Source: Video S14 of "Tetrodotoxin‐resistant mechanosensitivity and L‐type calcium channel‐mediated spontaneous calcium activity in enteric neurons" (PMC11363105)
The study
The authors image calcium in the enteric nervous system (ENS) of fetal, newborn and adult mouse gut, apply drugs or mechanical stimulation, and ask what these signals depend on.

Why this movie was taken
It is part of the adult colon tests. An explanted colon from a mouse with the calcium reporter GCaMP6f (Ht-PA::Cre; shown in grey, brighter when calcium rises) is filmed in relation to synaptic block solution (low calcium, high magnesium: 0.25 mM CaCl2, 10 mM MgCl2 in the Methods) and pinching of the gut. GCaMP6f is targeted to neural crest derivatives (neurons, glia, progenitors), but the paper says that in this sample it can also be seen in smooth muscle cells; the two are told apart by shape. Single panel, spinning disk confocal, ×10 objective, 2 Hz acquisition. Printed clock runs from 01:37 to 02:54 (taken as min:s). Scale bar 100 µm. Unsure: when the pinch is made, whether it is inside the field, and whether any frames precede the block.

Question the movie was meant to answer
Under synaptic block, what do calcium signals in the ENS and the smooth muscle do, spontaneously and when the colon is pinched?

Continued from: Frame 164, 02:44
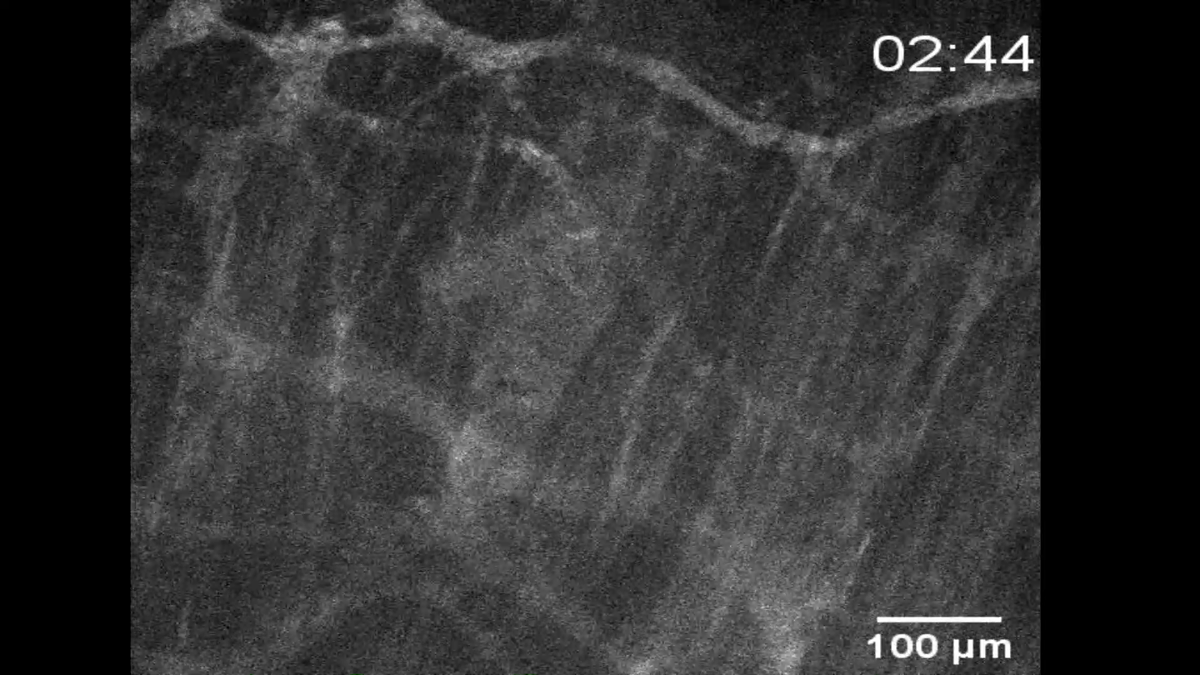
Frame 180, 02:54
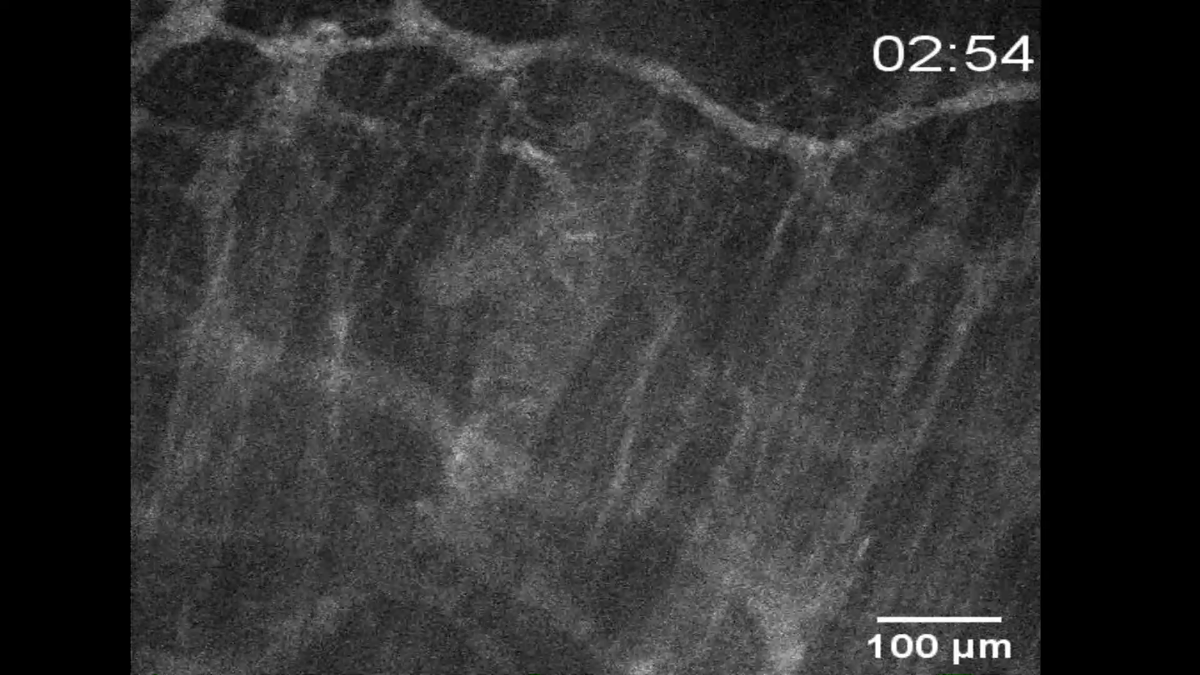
The colon wall ends the movie quiet. Nearly 50 seconds after the pull, no calcium rise spreads through the plexus or muscle, and the nodes neither draw together nor move back; the wall still creeps by about 1 µm in the direction of the pull. The streak joined to the upper strand's node and the wider forked streak keep their shapes and connections, which supports reading them as nerve bundles. The short line by the curved process stays steady.

Over the whole 77 seconds, the only large event is the displacement, and the only clear local calcium-like change follows it: one corner of the middle ganglion-like node brightened by about 40% and faded within about five seconds. If the pull was the pinch under block, a cell or process there probably sensed the deformation directly, while the failure of the rise to spread fits neurons that cannot recruit one another through synapses and muscle restrained by low calcium with high magnesium.

In the study's unblocked adult colon, pinching lights up many plexus cells and the field more than doubles in brightness at once, against a few percent here. That supports an effect of the block, but the wall there was displaced more than twice as far, at least by the first pinch, so weaker strain could contribute.

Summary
The adult colon coordinates its muscle through the myenteric plexus, a net of ganglia and strands of neurons and glia. Normally, stretch excites enteric neurons, and synapses relay the signal to motor neurons. Muscle can also raise calcium through its own channels and pacemaker cells. Low calcium with high magnesium should suppress transmitter release and may limit calcium entry into muscle.

From 01:37 to 02:05 the wall stays quiet, with variation near noise and slow drift. At 02:05 plexus and streaks jump together by roughly 50-56 µm within half a second, then return by 10-12 µm at 02:06 and another 2-4 µm by 02:08. Landmark spacing changes by at most about 2.5%, so the wall is mainly carried along, probably by a pinch outside the field. One corner of the middle ganglion-like node brightens by about 40% at 02:06 and fades by about 02:11. Nothing spreads, and the wall then holds its new place until 02:54.

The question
Partly. I saw no coordinated spontaneous calcium activity in plexus or muscle (01:37 to 02:05). After the displacement one cell-sized site in the plexus responded briefly (02:06 to 02:11), with no spread and no distinct muscle response or contraction. In the study's unblocked adult colon, single cells flash spontaneously, and pinching lights many of them and more than doubles field brightness. If the block was acting and the displacement was the pinch, this is consistent with suppressed transmission and restrained muscle, with direct mechanical activation surviving in at least one cell or process. The movie does not prove that cause: it has no identified unblocked period, the pinch is not visible, and local strain is small. Weak firing could be missed because cell bodies are barely resolved. Muscle and nerve streaks are not fully separable.

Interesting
The corner of the middle node fades over several seconds, continuing after the wall has stopped moving and while strands stay sharp, and the rest of the node does not follow. A direct calcium response to deformation is likelier than refocusing (moderate confidence). In another study about 15% of mouse colon myenteric neurons responded to deformation, and low calcium with high magnesium did not stop them (PMC3388088). Repeated pinches with a calcium-independent reporter and neuronal and glial markers would test this and identify the cell.

One streak joins the upper strand's node throughout (01:37 to 02:54), suggesting that some muscle-like streaks are nerve bundles lying parallel to muscle (moderate confidence). Staining the same field for neuronal, glial and smooth muscle markers would show whose quiet was recorded.

The wall recoils by only about a quarter of its jump and then stays put. It may still be held, or relaxed muscle may have slipped to a new rest position; I cannot tell which. Translation with 1-2% stretch may also be a weak stimulus for mechanosensitive neurons (moderate confidence). Calibrated stretch with strain mapping, before block, during it and after washout, would test both.

